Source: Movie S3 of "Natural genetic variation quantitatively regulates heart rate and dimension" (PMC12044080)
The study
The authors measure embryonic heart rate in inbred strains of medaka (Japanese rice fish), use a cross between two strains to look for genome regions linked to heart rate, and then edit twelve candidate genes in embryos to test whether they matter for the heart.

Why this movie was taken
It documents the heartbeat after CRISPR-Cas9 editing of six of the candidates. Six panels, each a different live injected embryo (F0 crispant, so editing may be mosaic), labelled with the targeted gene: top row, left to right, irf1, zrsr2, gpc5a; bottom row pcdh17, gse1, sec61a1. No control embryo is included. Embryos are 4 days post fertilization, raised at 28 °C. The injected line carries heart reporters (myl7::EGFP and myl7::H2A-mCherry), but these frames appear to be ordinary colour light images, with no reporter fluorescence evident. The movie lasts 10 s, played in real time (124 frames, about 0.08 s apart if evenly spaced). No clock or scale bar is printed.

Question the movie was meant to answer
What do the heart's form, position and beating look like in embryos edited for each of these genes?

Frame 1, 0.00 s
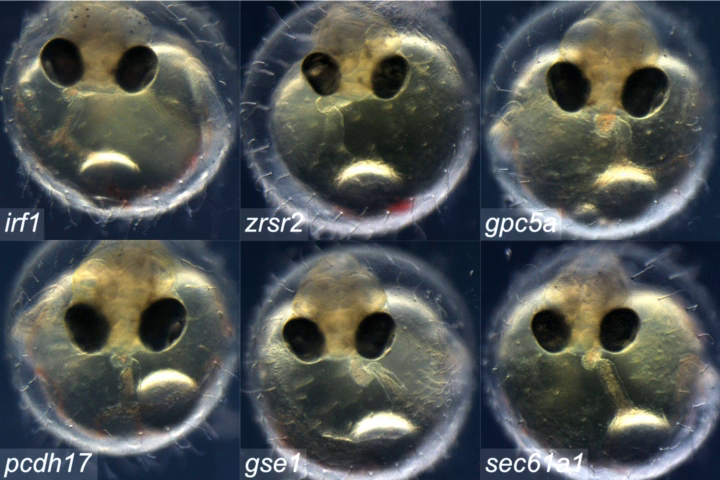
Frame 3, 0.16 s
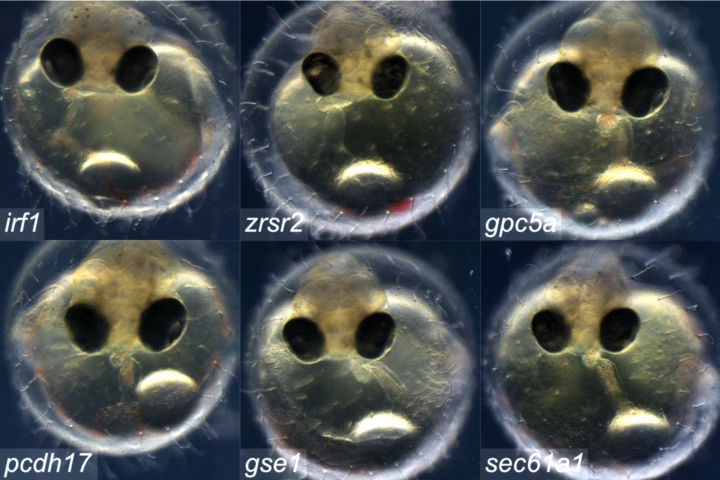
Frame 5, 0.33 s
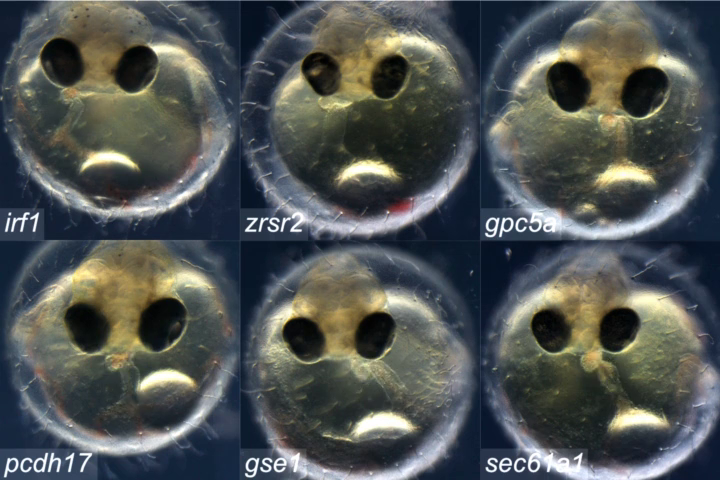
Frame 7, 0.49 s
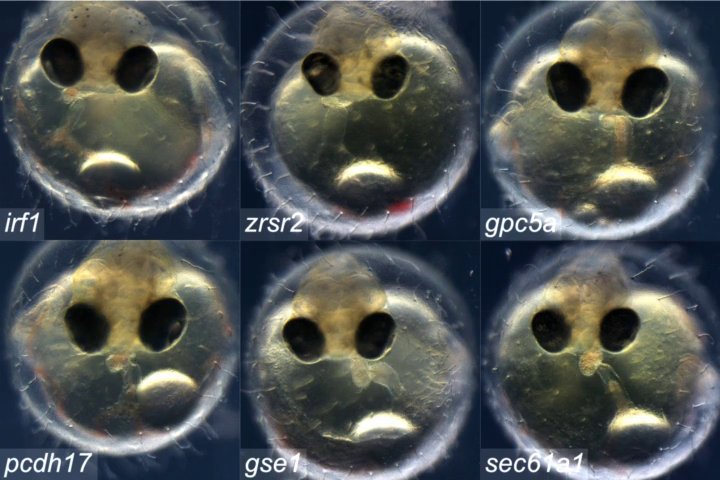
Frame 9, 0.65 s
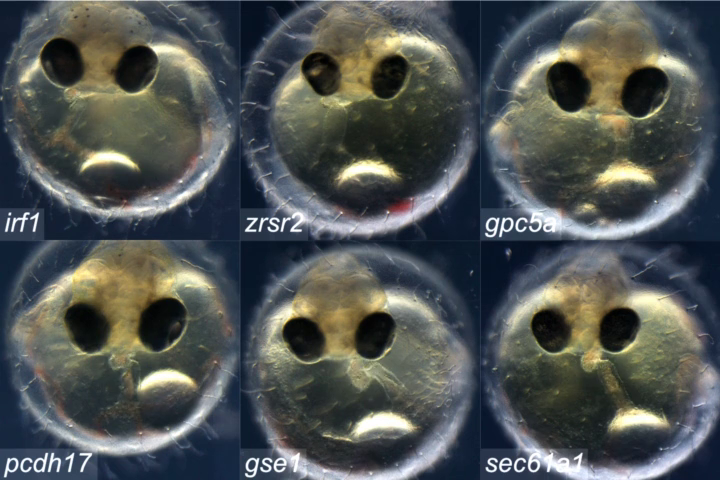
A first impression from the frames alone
The zrsr2 heart contracts in order but carries no visible blood, while a strongly red pool stays motionless. Frames: the atrium narrows as the ventricle bulges (for example 0.73, 1.63, 7.40 and 8.29 s), yet neither chamber ever reddens. A dense red pool at the yolk margin keeps its position and outline for 10 s. The other five hearts visibly move blood. Established knowledge: zrsr2 encodes a minor-spliceosome factor, and ZRSR2 is mutated in human myelodysplasia, so a blood defect might be expected. Inference: the strong red suggests that haemoglobin-bearing cells do form, so the visible fault is transport. Weak stroke, a blocked or unconnected return vessel, haemorrhage or a clot could each cause it.

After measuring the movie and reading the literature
Beating but bloodless heart, with blood pooled elsewhere
In one medaka embryo edited for zrsr2 the heart beats steadily but shows no red blood while a red pool sits still at the yolk edge, and the same pairing appears in one btbd1 and two blzf1 embryos, so it looks like a general sign of failed circulation rather than something special to zrsr2.

One zrsr2 embryo was filmed, so what follows is about one animal, and its cause is untested: no vessel marker, tracer, rescue or scored mock control is available.

What is seen is clear. The atrium and ventricle each beat 12 times in ten seconds in fixed alternation, about 72 beats a minute. In hearts carrying blood the red-to-green ratio swings with the beat: 1.6 to 3.6 times quiet yolk in the five other embryos of this movie, 4 to 5 times in two controls. In zrsr2 it is 0.8 times, background, although the heart moves as much as pcdh17's. A red patch at the yolk margin keeps its area (138-145 pixels) and its place to within a tenth of a pixel.

It is not particular to zrsr2. Of 20 panels in three movies, 4 have such a pool: zrsr2, btbd1 and blzf1 twice. The same 4 have hearts at colour background. The two adprhl1 F0 panels seem to be one embryo, so this is 4 of 19 embryos; the two blzf1 embryos differ. Neither control and none of three F2 mutants shows it; the blzf1 F2 heart is red.

Some measurements count against a sharp split. The pool call holds for cut-offs 0.42 to 0.46, but at 0.40 adprhl1 F0 and blzf1 F2 also give small patches with red hearts. The colour gap between groups is 1.1 to 1.6. Red fraction alone leaves a small ripple in zrsr2, and a moving-yolk index does not single it out. Sparse cells or plasma flow would be missed.

Best reading, inferred: red cells form but do not circulate, probably because a malformed heart or an unconnected vessel does not move them. A clot or bleed remains possible. A strongly red pool argues against a gross lack of haemoglobin; zebrafish zrsr2 mutants start primitive blood normally, with mild anaemia later.

The paper prints this embryo in Fig. S8, red patch visible, and like patches for btbd1 and blzf1 in Fig. 5B, without remark. It scores 16 zrsr2 embryos as cardiac but does not say how many had flow; their heart rate is not significantly changed. The nearest known result is the medaka versican mutant, with a beating heart, no flow and blood cells kept where they form; no blood flow is already a scored class in medaka crispants.

A real sign of circulatory failure, then, and a new case of a known kind. Counting flow in zrsr2 crispants against mock controls, with a plasma tracer and vessel reporter, would decide whether zrsr2 adds anything.

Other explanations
1. zrsr2-specific blood or release defect: about 0.1. For: zebrafish zrsr2 mutants have mild anaemia at 2 dpf and fewer erythroid cells at 5 dpf. Against: strongly red pool here; normal onset of primitive blood in zebrafish; same picture in 1 btbd1 and 2 blzf1 embryos.
2. Haemorrhage or clot that emptied the circulation: about 0.1, and it could also be the reason for the stasis. For: compact, motionless patch. Against: similar low-margin site in 4 embryos. Not tested (no vessel marker).
3. Blood in the heart hidden by light, focus or colour: under 0.03. Against: red seen in 5 of 5 other panels of the movie.
4. Pool is pigment or myl7 reporter: under 0.05. Against: it lies outside the heart and is absent from the 16 red-heart panels at cut-off 0.42 and above.
Separate question, gene or injection: not tested. Mock controls give 17 cardiac to 257 normal, zrsr2 16 to 32, but circulation was not counted in either.

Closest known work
Nearest: PMC6603046 (opened), medaka versican mutant lht: heart beats, no looping, no blood flow, blood cells remain in the ICM. Same: beating heart, no visible flow, retained red cells. Differs: gene, stable line, many embryos, vessels shown to lack lumen.
PMC9501576 (opened), zebrafish zrsr2 knockout: normal onset of primitive blood, mild anaemia at 2 dpf, HSC loss, cardiac edema. Same gene; passages read do not report an empty beating heart or pool.
PMC10445736 (opened), medaka F0 heart crispants where 'no blood flow or retrograde blood flow in the heart' is a scored category. Same method and sign; other genes, 6 dpf.
Left as new: only that single medaka crispants of zrsr2 and btbd1, and two of blzf1, show this known sign.

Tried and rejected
Red fraction alone left a beat-locked ripple in zrsr2; log R/G brought it to background. Lower-left moving patch tested as blood flow and rejected: one slow event, no beat frequency. Moving-yolk index did not separate panels and is not used. Pool threshold varied: holds at 0.42-0.46, fails at 0.40 and below. Embryo independence tested: adprhl1 F0 in S2 and S4 counted once. Zrsr2-specific reading demoted because of btbd1 and blzf1.

